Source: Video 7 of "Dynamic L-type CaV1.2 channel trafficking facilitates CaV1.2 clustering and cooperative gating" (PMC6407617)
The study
The authors express fluorescently tagged CaV1.2 calcium channels in tsA-201 cells (a human embryonic kidney line), film them by TIRF and spinning-disk confocal microscopy, and test how channel movement relates to the cytoskeleton, channel clustering and channel activity.

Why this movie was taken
It examines CaV1.2-containing structures in relation to the plasma membrane. Red is CaV1.2-RFP, co-expressed with α2δ and β3 subunits. Green is FM 1-43 (1 µM), a membrane dye perfused over the cell after the recording has begun (about 10 time points in, per the methods). The cell is vehicle-treated. Single merged panel, a maximum-intensity projection of confocal z-stacks (0.5 µm steps). A cyan arrow marks a structure of interest. Printed clock from 0 to about 422 s, about 2.5 s per frame over 170 frames. Scale bar 2 µm.

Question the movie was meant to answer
How do CaV1.2-containing structures move relative to the plasma membrane, and how do the red and green signals relate over time?

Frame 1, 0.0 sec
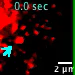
This tsA-201 cell is building CaV1.2, the L-type channel that admits calcium on depolarization. The pore-forming subunit is made in the ER, where β3 and α2δ are known to aid its folding, export and surface stability. Channels then travel through the Golgi in carriers to the plasma membrane, and endocytosis returns some to endosomes for recycling or degradation. CaV1.2-RFP marks the channel wherever it sits, so it cannot by itself separate surface clusters from internal cargo. FM 1-43 should help: it fluoresces in the outer leaflet, cannot cross the bilayer, and enters only with endocytosed membrane or through a surface connection. Overlap in a z-projection is only suggestive, however.

The cell is still unstained: CaV1.2 is visible but no FM-labelled membrane outline is, the straight strip at the edge being an image border. Most channel lies in a saturated mass, probably ER, Golgi and clustered endosomes of the cell interior. Separate puncta of roughly half a micrometre spread outward from it, consistent with carriers, endosomes or surface clusters. The arrowed body, over 1 µm across, is too large for a single transport vesicle and is more likely an enlarged endosome, a lysosome or a cluster of vesicles. One frame cannot show which structures move.

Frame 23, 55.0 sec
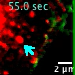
FM 1-43 has now reached the cell and is inserting into the outer leaflet of its plasma membrane: a trace appears at about 45 s and a clear diagonal edge by 55 s, with lacy membrane beyond it that is probably ruffles or a neighbouring cell. Several CaV1.2 puncta that were in the outer zone before the dye arrived prove to lie at this edge, some overlapping FM. They could be surface clusters or carriers just beneath the membrane. FM leaking into the RFP channel is a poor explanation, because these puncta predate the dye.

The arrowed body stays almost in place, roughly 4 µm inside the edge and without visible FM. That argues against an open surface connection there, although dye is still arriving and saturated RFP could hide a weak signal. An endosome remains possible, because any formed before the dye would be unlabelled. Smaller CaV1.2 structures around it rearrange within about 10 s, consistent with vesicle transport, and the interior mass now resolves into more separate bodies.

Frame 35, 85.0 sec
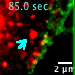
The large CaV1.2-containing body has switched from slow, local movement to a directed run toward the plasma membrane. Until 80 s it crept only about half a micrometre, stretching and putting out a short lobe toward the cell edge. By 85 s it lies about 1.5 µm farther out, its old position is empty, and roughly two-thirds of the original distance to the edge remains. About 0.3 µm/s in one direction is hard to explain by diffusion of something this size. It is more probably motor transport, perhaps kinesin pulling along microtubules, with the stretching reflecting traction or tethers letting go; in atrial muscle cells the internal CaV1.2 pool is closely associated with microtubules [PMC6135870]. Its irregular outline may include a smaller punctum that was in its path, overlapping or joining it.

FM 1-43 now outlines a nearly continuous plasma membrane, yet the body shows no clear FM. This strengthens the case for internal cargo that has not fused. Growing overlap at edge puncta may simply reflect dye loading, so channel delivery is not yet shown.

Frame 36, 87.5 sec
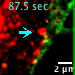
The large CaV1.2 body keeps running outward and now comes close to the plasma membrane. It covered roughly another 1.3 µm in 2.5 s, about 0.5 µm/s, while the FM-labelled edge beside it stayed put, so the cargo approached the membrane rather than the edge retracting onto it. Two successive fast steps in nearly the same direction strengthen the case for motor transport, probably by kinesin on a microtubule. The body has also become more compact and rounded, and the faint punctum just behind it stayed where it was, so that one was probably not part of the cargo.

Only the side of the body facing the edge shows CaV1.2 and FM 1-43 together, next to an edge punctum that was already double-labelled. This fits first contact with, or close apposition to, that punctum, and in a projection the two could lie at different heights. The body's centre is still about 1.7 µm inside the outer margin of the membrane. The rest of the body remains bright, compact and without clear FM, so neither fusion nor channel delivery is evident yet.

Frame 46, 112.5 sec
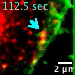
The CaV1.2 body reaches the plasma membrane, stops there and gains FM 1-43, which fits its membrane becoming accessible from outside. It travels about another micrometre to arrive at the edge by 90 s, slides a similar distance along the membrane by 95 s, and then stays almost in place until 110 s. FM overlap begins on one flank at 90-92.5 s, covers most of the body by 97.5 s and is strongest at 107.5-110 s, outpacing the slower staining of the nearby edge. A narrow fusion pore could admit dye this way, but so could merging with FM-labelled endosomes or a membrane fold above or below it.

By 112.5 s the compact body has become a chain of double-labelled lobes just inside the edge, its centre about 0.5 µm deeper. The upper lobe lies where a smaller double-labelled punctum sat, so the two have probably joined or overlapped. CaV1.2 stays concentrated rather than spreading along the membrane. If fusion occurred, it was probably partial, or channels remained clustered; full collapse and channel delivery remain unproven.

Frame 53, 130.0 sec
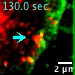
The CaV1.2 body stays at the membrane as a discrete organelle and slides back and forth along it. By 117.5–120 s the chain has resolved: CaV1.2 gathers in one rounded, FM-labelled body about 1 µm across, over a micrometre along the membrane from where it sat at 110 s, while the lower lobes become separate and more FM-rich, so any joining was loose or only apparent. The body holds its place until 125 s, then stretches and slides back the other way. By 130 s its main mass lies about 1 µm along the membrane but no deeper in the cell, leaving a small double-labelled punctum at its former site and an FM-rich patch at its membrane-facing side.

This argues against full collapse into the plasma membrane. The displaced part retains at most weak FM, so much of the earlier overlap probably came from adjacent FM-labelled membrane, although brief fusion followed by dye loss remains possible. Transport along cortical actin or on a microtubule running beside the membrane could drive the sliding, perhaps after fission of the punctum left behind. Alternatively, another CaV1.2 body may have arrived alongside.

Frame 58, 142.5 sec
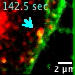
The CaV1.2 body pulls back from the membrane for a single frame, then returns. At 132.5 s it is compact, about 0.7 µm deeper and without clear FM, touching the double-labelled punctum left at its former site. By 135 s it has moved about 0.9 µm back onto that punctum. It stretches at 137.5 s, with an FM-poor tail toward the cell interior and FM at its membrane end, then compacts by 140 s. Such reversals fit opposing motors or an elastic tether to the cortex. In reconstituted systems, vesicles carrying both dynein and kinesin elongate while the motors pull against each other and can then reverse [PMC10662051], so a cortical tether is not required.

FM comes and goes with position, favouring overlap or docking with an FM-labelled compartment, though repeated transient fusion remains possible. At 142.5 s FM covers much of the body but not its far cap. Dye should spread quickly through one continuous membrane, so this patchiness suggests adjoined compartments, unless strong RFP masks weak FM. A double-labelled lobe links it to the edge, but CaV1.2 remains concentrated, still without evidence of full collapse.

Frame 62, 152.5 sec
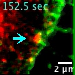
The CaV1.2 body slides about 0.8 µm along the membrane onto the double-labelled lobe beside it, then shifts inward again without dispersing. The gap between them closes through 145 and 147.5 s, and by 150 s they form one rounded body with FM 1-43 over most of it. The two may have coalesced, or simply overlap in the projection.

By 152.5 s the body lies roughly 0.4 µm deeper. Its inner face is now FM-poor, while FM caps the membrane-facing side and continues as a strip toward the cell edge. Such a strip could be a membrane fold, or a tether stretched by an inward motor or actin pull. The renewed separation supports adjoined compartments over one fully dye-filled organelle, though movement between sequential channel exposures could exaggerate it.

The double-labelled punctum farther along the edge hardly moves, so it seems anchored, while this body remains mobile. CaV1.2 is still concentrated, with no visible spread into the membrane.

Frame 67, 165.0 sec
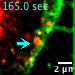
The CaV1.2 body stays tethered at the membrane, and FM 1-43 becomes more evenly spread over it without the channel dispersing. At 155 s it stretches about 0.4 µm inward while its FM-rich end stays put, then recoils within 2.5 s. It lengthens again more mildly at 160 s and rounds up by 165 s. This repeated stretch and recoil fits a cortical anchor resisting intermittent motor or actin pull.

A small double-labelled punctum that touched its flank at 152.5 s is distinct by 155 s and remains so, making overlap likely for that contact. The FM strip, which ran beyond the edge as a spike at 160–162.5 s, has gone by 165 s, perhaps a membrane fold or thin protrusion retracting.

FM was mostly on the membrane-facing side until 162.5 s; at 165 s the whole body shows moderate overlap. Dye may have entered through a brief connection, or the body may have turned beneath FM-labelled membrane. CaV1.2 remains compact, so full collapse is still unsupported.

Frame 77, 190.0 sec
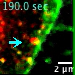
The CaV1.2 body remains docked at the plasma membrane, and its channel-rich part separates again from the FM-labelled part. The even FM 1-43 at 165 s did not last: by 170 s FM was mostly on the membrane-facing side, it covered more of the body at 177.5 s as the body lay along the edge, and from 182.5 to 190 s the body lies across the edge with an FM-poor inner half and a strongly double-labelled outer half. This weakens the dye-entry reading of 165 s and favours a body turning or sliding against FM-labelled membrane, perhaps a fold or docked endosome. Strong RFP could still hide weak FM, and a channel offset of about 0.1 µm, shared with neighbouring puncta, could exaggerate the split.

The nearby edge shifts inward about 0.3 µm by 180 s and the body moves with it, as expected of a cortical anchor; it then backs off by about another 0.25 µm. CaV1.2 stays compact, without visible spread.

Deeper in the cell, several mobile CaV1.2 puncta now overlap FM, more than two minutes after dye arrival. They are probably endosomes carrying membrane retrieved from the surface, though projected surface membrane could contribute.

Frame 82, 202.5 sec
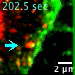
The CaV1.2 body slides along the plasma membrane and loosens from it, and a compact FM 1-43-labelled spot becomes distinct on its outer side. At 192.5–195 s its FM is weak and the body stretches toward the edge. By 197.5 s it has rounded up about 0.7 µm from its 190 s position, mostly along the membrane and only about 0.3 µm deeper, with the bright FM spot separated from the edge by a strip of dimmer FM. Spot and strip persist to 202.5 s while the body hardly moves.

A spot that stands apart from the edge makes a fold fixed to the membrane less likely than I suggested, and favours an FM-labelled endosome attached to the body, or a dye-bearing subdomain of it. Because body and spot then stay still together, physical attachment is not yet tested. The stretch followed by compaction could be a tether loosening or scission, with dynein or actin pulling, but the FM spot may instead have joined between exposures. The persistent FM-poor part still argues against one uniformly dye-filled membrane, and CaV1.2 remains packaged.

Nearby, double-labelled puncta rearrange into several elongated bodies, probably remodelling endosomes.

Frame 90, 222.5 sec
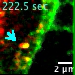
The CaV1.2 body touches the plasma membrane again and then withdraws with FM 1-43-labelled membrane. It holds its place until about 210 s, stretches outward so that its FM-rich end meets the edge at 212.5-215 s, and by 220 s lies about 0.7 µm deeper. It creeps slightly farther by 222.5 s, leaving a clear gap from the edge that is almost free of FM.

FM overlaps roughly the outer two-thirds of the body rather than a spot, and both parts now travel together. This is the first clear co-movement away from the edge, and it strengthens the case that the FM-labelled membrane is physically attached cargo, probably an endosome docked to or merging with the CaV1.2 compartment. Dye gained during the renewed contact is also possible, as is the body turning. Dynein or actin could drive the retreat. The inner end stays FM-poor, so full mixing is unproven, and CaV1.2 remains packaged.

Deeper, another large double-labelled body appears from about 207.5 s, consistent with endosomal traffic.

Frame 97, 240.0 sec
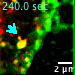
The CaV1.2 body stays inside the cell and appears to exchange membrane with neighbouring endosomes while FM 1-43 spreads over nearly all of it. At 225–227.5 s it is rounded, with an FM-poor inner cap and a small double-labelled punctum about 1 µm away. By 230 s a tail runs from the body toward that punctum's site. FM covers almost the whole body at 235 s, an FM-poor flank and the tail return at 237.5 s, and by 240 s the body is larger, lobed and almost fully double-labelled, with a second punctum at its upper side.

The body now lies about 2 µm from the cell edge, so projected edge membrane explains the overlap less well. Fusion with FM-loaded endosomes, or tubules extending from a shared compartment, is more likely. The returning FM-poor flank means rotation or stacking could still mimic mixing. The channel stays packaged, favouring endosomal handling over delivery to the surface during this interval.

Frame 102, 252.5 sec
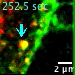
The CaV1.2 body stays inside the cell and contracts from an irregular, lobed shape into a compact organelle, but its FM 1-43 still does not fill it. By 242.5 s the small double-labelled punctum at its upper side is continuous with it, and by 245 s that punctum is no longer distinct. This fits coalescence, though stacking in the projection remains possible. An FM-rich tail at its lower end shortens and is nearly gone by 250 s, perhaps a tubule retracting or detaching. The body shifts only about 0.3 µm outward and remains well short of the edge.

An FM-poor, CaV1.2-rich flank facing the cell interior reappears at 242.5 s, nearly disappears at 250 s and is clear again by 252.5 s. The near-complete FM coverage at 240 s therefore did not last, which weakens full mixing and favours attached compartments or distinct subdomains. Some neighbouring puncta show a similar fringe, so channel offset may contribute. CaV1.2 remains packaged, as expected of endosomal cargo.

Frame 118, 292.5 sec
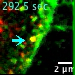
The CaV1.2 body travels back to the plasma membrane and docks there, while its channel-rich, FM 1-43-poor part ceases to be distinct. It moves about 1 µm outward between 260 and 265 s, stretching toward the edge, and touches FM-labelled membrane by 272.5 s. It then stays at the edge through 292.5 s, which fits motor transport followed by cortical tethering.

The FM-poor part faced the cell interior at 252.5 s but the membrane from 260 to 280 s, so the assembly probably turned. This reversal makes the fixed channel offset I raised earlier a poor explanation and supports real subdomains or attached compartments.

By 292.5 s the body is rounded, roughly 0.9 µm across instead of 1.5 µm, and overlaps FM throughout. The FM-poor part may have merged, detached or passed material to the membrane. A faint CaV1.2-containing link toward the edge at 285 s permits partial delivery, but rotation or stacking remains possible, and most of the channel stays packaged.

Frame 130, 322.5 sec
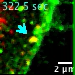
The CaV1.2 body stays docked at the plasma membrane for the whole 30 s, its longest nearly stationary stay there so far. It changes tilt and shape but its centre hardly shifts, as expected of cargo held in the cortex, probably by actin or a membrane tether.

Its shrinkage at 292.5 s did not last: the body is about 1.1 µm across by 297.5 s and 1.2–1.4 µm long afterwards. That weakens my suggestion that material had left it, and turning or temporary compaction fits better. FM 1-43 now overlaps nearly all of it across successive frames, consistent with an increasingly FM-loaded compartment. Mixing is still incomplete or masked, because a thin FM-poor rim faces inward at 307.5 s and a small CaV1.2-rich spot appears toward the membrane at 317.5 s, no longer distinct at 322.5 s.

The neighbouring membrane becomes lumpier, perhaps through folding or docked endosomes. No CaV1.2 visibly spreads along it, so wholesale delivery remains unsupported.

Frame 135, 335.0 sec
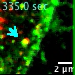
The CaV1.2 body ends its long stay at the plasma membrane and withdraws into the cell, still packaged. At 325-327.5 s its FM-rich part shifts slightly outward against the edge while an FM-poor, CaV1.2-containing tail remains near the old inner margin. This suggests an assembly stretched between cortical and internal attachments. By 330 s it has recoiled and shortened, then it retreats about 0.7 µm in 2.5 s and more slowly to 335 s, leaving a clear gap from the edge. Release of a tether followed by dynein-driven transport is a plausible cause; actin could also contribute.

A CaV1.2-rich, FM-poor cap re-emerges on the membrane-facing side by 332.5 s, with FM on the inward side. The near-complete overlap I took at 322.5 s as increasing loading was therefore at least partly orientation or masking. The compartments travel together but still seem incompletely mixed, favouring attached endosomes or stable subdomains. No CaV1.2 patch of comparable size remains at the docking site, so this visit shows no wholesale channel delivery.

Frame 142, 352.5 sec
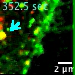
The CaV1.2 body now makes its deepest withdrawal yet, and it is carried back toward the cell interior with FM 1-43-labelled membrane. It covers about 3.3 µm in 17.5 s, slowly at first, then in steps of up to 0.3–0.4 µm/s between 345 and 352.5 s. That ends roughly 5 µm from the membrane, farther in than where it started. Sustained inward movement with pauses fits dynein on microtubules, probably after the cortical tether had let go.

FM now covers most of the body. The large FM-poor cap of 335 s has shrunk to a thin, shifting rim, clearest on the trailing side at 347.5–350 s. So mixing may have advanced, though turning or saturation could hide a cap. By 352.5 s the body overlaps a double-labelled punctum beside the interior mass, and fusion cannot be told from stacking.

At the edge left behind, a thin FM-labelled protrusion joins the membrane by 340 s and folds into a local bulge, probably an actin-driven ruffle. CaV1.2 leaves packaged, which fits endosomal cargo better than delivery.

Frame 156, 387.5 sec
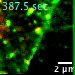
The large CaV1.2 body stays deep in the cell instead of making another run to the membrane. It remains beside the interior mass until about 370 s, partly beyond the margin of view, drifts about 0.7 µm, and is gone from view or indistinguishable by 375 s. An FM 1-43-rich, CaV1.2-containing body of roughly 0.7 µm, plain by 377.5 s, was already entering nearby at 370 s while the large body was still visible. It is therefore more probably a separate endosome than a remnant of the first, and the arrowed cargo's fate is unknown.

Other traffic continues: smaller puncta rearrange between frames, and a double-labelled body about 1 µm across stands out nearer the edge by 387.5 s, probably an endosome arriving or fusing. Two double-labelled structures at the membrane hardly move, supporting anchored clusters or docked cargo. The upper one shows a CaV1.2-rich inner side at 387.5 s, so uneven overlap is not unique to the arrowed body.

The FM-labelled bulge shrinks and is gone by 375 s, consistent with a retracting ruffle; a fragment outside the edge at 367.5-370 s may have been shed from it.

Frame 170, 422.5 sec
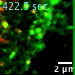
Around its edge the cell keeps remodelling endosomes and membrane, and one double-labelled structure I called anchored proves changeable. The upper one keeps a bright CaV1.2 core until 407.5 s. Around 405 s an FM 1-43-rich chain or tubule runs more than 1.5 µm inward from it, then resolves into separate bodies by 410 s. The CaV1.2 signal falls to less than half between 407.5 and 410 s and never recovers its former brightness. By 422.5 s a cluster of FM-rich bodies with only a small CaV1.2 spot occupies its place. RFP dims throughout the field during the recording, but a drop within one frame is too sudden for bleaching. Tubulation and sorting of channel from lipid could do this, but the core moving away, or new endosomes arriving in front of it, would look similar. The lower structure stays put, consistent with cortical anchoring.

From about 410 s the nearby edge becomes lumpy and bulges outward about 0.5 µm, probably actin-driven.

The FM-rich, CaV1.2-containing body beside the interior mass persists, yet some CaV1.2 there remains FM-poor after six minutes of dye, probably biosynthetic or older cargo. The arrowed body's fate is unresolved, and no visit to the membrane showed wholesale channel delivery.

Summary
CaV1.2 reaches the plasma membrane in carriers and returns by endocytosis. CaV1.2-RFP marks channel in every compartment, while FM 1-43 marks surface membrane and whatever exchanges with it. Before dye (0 s), channel filled a bright interior mass and scattered puncta. FM labelled the cell edge from about 45–55 s. A large CaV1.2 body, initially without visible FM, ran outward from 80 to 90 s at up to about 0.5 µm/s, probably on microtubules. It overlapped FM at the membrane (92.5–112.5 s), slid along it, then repeatedly stretched, recoiled, left and returned, as cargo pulled by opposing motors or held by a cortical tether might. It withdrew with FM-labelled membrane attached from about 217.5 s, docked again at about 272.5–325 s, then retreated roughly 5 µm from the edge by 352.5 s and became untraceable by 375 s. Meanwhile, FM-labelled, CaV1.2-containing bodies accumulated inside, consistent with endocytosis. The arrowed cargo behaved most like a mobile recycling endosome, still packaged when last followed; in atrial muscle cells internalized CaV1.2 is sorted to Rab11a recycling endosomes [PMC6135870].

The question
The movie answers the movement part clearly for one structure and the signal part only partly. CaV1.2 cargo can run to the membrane, dock, slide along it, leave and return (80–90, 110–135, 215–240, 272.5–352.5 s), while some other puncta near the edge stay almost fixed. Red and green begin separate (0–85 s), overlap at contact (92.5–112.5 s), separate when the body briefly backs off (132.5 s), and partly separate at 190 s. They travel together from about 217.5 s and overlap nearly completely at 235–240 and 292.5 s, although an FM-poor cap reappears at 332.5–335 s. Overlap during the first contact may be mostly adjacent membrane, but strong FM on the body 2–5 µm from the edge (225–260, 337.5–350 s) shows that the assembly really acquired dye. Whether dye came through fusion with the surface or by joining FM-loaded endosomes remains open, given z-projection and saturated RFP; bleed-through is a poor explanation. No visit showed wholesale channel spread; small deliveries could be missed.

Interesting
1. The body stretches and recoils at the edge (137.5–140, 155–157.5, 325–330 s), suggesting an elastic tether opposing motor pull. The shape changes are fairly clear; the tether is inferred, and dynein–kinesin tug-of-war alone can elongate a vesicle before it reverses [PMC10662051]. Fast imaging with labelled microtubules and actin, then acute nocodazole, latrunculin or dynein inhibition, would test it.

2. FM-poor, CaV1.2-rich and FM-rich parts stay or travel together, yet remain distinct for minutes (197.5–280, 335 s). They could be docked endosomes or stable subdomains. I am moderately confident that they are real: neighbouring puncta share an offset of only about 0.1 µm, and the body's own offset reverses as it turns. Simultaneous two-colour super-resolution with Rab5, Rab7, Rab11 or LAMP1 would distinguish them. An impermeant FM quencher, or a pH-sensitive extracellular tag on the channel or α2δ, would reveal surface connections.

3. A double-labelled structure at the edge gives way, after an FM-rich chain appears (405 s) and its CaV1.2 core dims abruptly (410 s), to FM-rich bodies with only a small CaV1.2 spot (422.5 s). This might be sorting of channel from lipid, but confidence is low because the core could have moved or new endosomes arrived; RFP bleaching is too gradual for the sudden drop. A photostable channel tag, volumetric tracking and sorting-nexin or retromer markers and knockdown would test this.

